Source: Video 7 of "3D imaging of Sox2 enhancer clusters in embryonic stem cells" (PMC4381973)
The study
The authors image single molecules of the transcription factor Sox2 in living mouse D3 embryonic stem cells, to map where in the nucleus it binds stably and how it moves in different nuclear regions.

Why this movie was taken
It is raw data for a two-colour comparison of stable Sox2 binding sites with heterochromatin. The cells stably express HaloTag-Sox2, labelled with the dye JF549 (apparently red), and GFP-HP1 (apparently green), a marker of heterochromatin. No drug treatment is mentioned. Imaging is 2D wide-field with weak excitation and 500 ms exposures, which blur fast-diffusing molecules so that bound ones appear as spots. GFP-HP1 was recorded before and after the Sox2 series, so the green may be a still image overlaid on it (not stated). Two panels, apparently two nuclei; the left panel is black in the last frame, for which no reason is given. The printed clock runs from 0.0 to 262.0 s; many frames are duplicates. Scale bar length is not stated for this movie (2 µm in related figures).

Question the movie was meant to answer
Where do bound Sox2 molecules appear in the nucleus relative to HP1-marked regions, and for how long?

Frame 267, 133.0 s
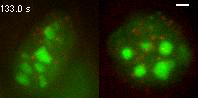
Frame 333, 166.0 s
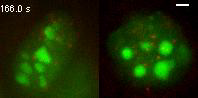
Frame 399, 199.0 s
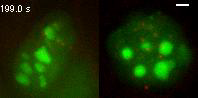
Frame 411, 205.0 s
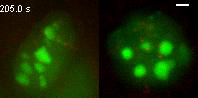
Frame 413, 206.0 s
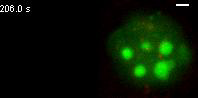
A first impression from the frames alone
A Sox2 punctum holds one heterochromatin border for more than 70 s and is lost in one step. Seen: a small Sox2 spot just outside the focus is steady from about 120 s, with weaker signal there from about 97 s, and is gone between 193.5 and 194 s while other sites turn over. Known: mean specific Sox2 binding is near 12 s. Inference: either one molecule is exceptionally stable, or a dense group of sites is refilled so fast that only the last loss shows. The border of a chromocenter as a Sox2-retaining place is not explained by the background. This is the longest well-defined stay in the record. Video compression, an immobile dye aggregate or hidden recording pauses could lengthen it.

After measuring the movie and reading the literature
One Sox2 spot stays about seventy seconds
A single bright dot of the gene regulator Sox2 did stay beside a clump of silent chromatin for at least 70 seconds and vanish almost at once, but other places in the same movie stay lit as long, and nothing solid shows that the clump's border holds it.

The deciding controls (raw frames, histone bleaching control, dye-only cells, DNA-binding mutant) are absent here, so cause is untested. What follows concerns one event in one of two nuclei.

Sox2 usually stays on specific sites for seconds; the source paper quotes about 12 s and measures 6.9 s with its light sheet. The reader saw a red dot beside an HP1 focus last over 70 s and vanish at once.

The dot is real. It averages 28.4 +/- 4.4 grey levels in frames 241-387, with 0 of 147 frames below half, and falls from 19.1 at frame 388 to -1.5 at 389. Segmentation gives one level from 123.5 to 194 s. Frames are not frozen.

It is less clean before that. The place is lit without a gap for 123-134.5 s in all, with a brighter level at 100.5-104 s and a neighbour at 139-146 s, so several molecules came there. A strict linker splits the stay into 42.0, 35.5 and 51.5 s. The last 70 s, with one level and a final step like most other sites measured, favours one molecule; fast refill remains a serious rival.

Is it exceptional? In its own nucleus, yes: from frame 201 it is the longest-lit of 23-35 sites, the next lasting 18-32 s. In the other nucleus 2-6 of 48-64 sites exceed 70 s. A simple exponential does not explain this: a 12 s mean would give about 1.3 per 400 events, but this movie's own mean gives about 0.02. The tail is heavy, or sites are refilled. Another cell with another dye also has stays of 40 s or more, and minute-scale stays are reported for RBPJ, listed for many factors, and found for NuRD under similar imaging.

Is the border special? The dot lies about 0.6 um out, in the gap between two foci, where the paper's own over-labelled image shows more Sox2. Long-lived sites cluster near HP1 edges in the left nucleus (10/16 v 13/49, p=0.015) but not the right (7/20 v 21/77, p=0.58). The test was chosen afterwards, and compression ringing is strongest at those edges. The paper sees weak exclusion below 600 nm and no border peak.

The paper's figures for this experiment map density, not dwell time. So the stay is confirmed; one molecule is likely but unproven; border retention rests on one dot and one nucleus. I rate it an ordinary example of a known long tail.

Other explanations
1) Rapid refill of a dense site; about 25%. For: the place is lit from frame 120-143, an extra level at 100.5-104 s, a neighbour at 139-146 s, and durations too long for an exponential with this movie's mean. Against: 0 of 147 frames below half level and no return in the 11 s left. 2) Immobile free dye or aggregate; about 8%. For: no dye-only control. Against: loss of about the same size as other sites; in other data the authors say single molecules were seen only inside nuclei. 3) The chromocenter border retains Sox2; about 3%. For: sites with a track over 20 s lie 0-4 px outside HP1 foci in 17 of 36 v 34 of 126 others, p=0.026. Against: only the left nucleus carries it (10/16 v 13/49, p=0.015; right 7/20 v 21/77, p=0.58), chosen after looking, ringing is strongest at green edges, and this spot is about 0.6 um out between two foci. 4) Codec hold or unmarked pause; about 1%. Remainder, about 3%: something else, e.g. overlap in depth.

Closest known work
Nearest opened: PMC11787368 (passages): RBPJ specific residence about 250-277 s, and binding up to hundreds of seconds listed for GR, ER, SRF, CDX2, FoxA1, CTCF, TBP and GAF; same: long tail in living nuclei; differs: factor, no HP1. PMC4381973 (source, opened): same movie, mean dwells and clusters; no 70 s stay. PMC10643137 (passages): 500 ms, about 40 W/cm2, 561 nm; NuRD stays a minute or more and observed stays are bleaching-limited; differs: protein. PMC7089971 (passages): Sox2 foci in ES cells co-localise with condensed chromatin, interactions of about 10 and 150 ms; differs in time scale. Abstract openings only: PMC12787584, PMC9271091, PMC4484393. Left as new: one Sox2 example, beside HP1, in one nucleus.

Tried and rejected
Codec hold. Durations up to 243 s in a check, which traces show to be many-level chains. Sub-pixel centroid as exchange test: block edge at x=32. Slow rise at 104-130 s: depends on the background ring. 'Expected once per movie' from a 12 s exponential: withdrawn, since this movie's own mean predicts about 0.02. Border enrichment: not accepted, absent in one of two nuclei. Video 10 (61,86): the scale bar.

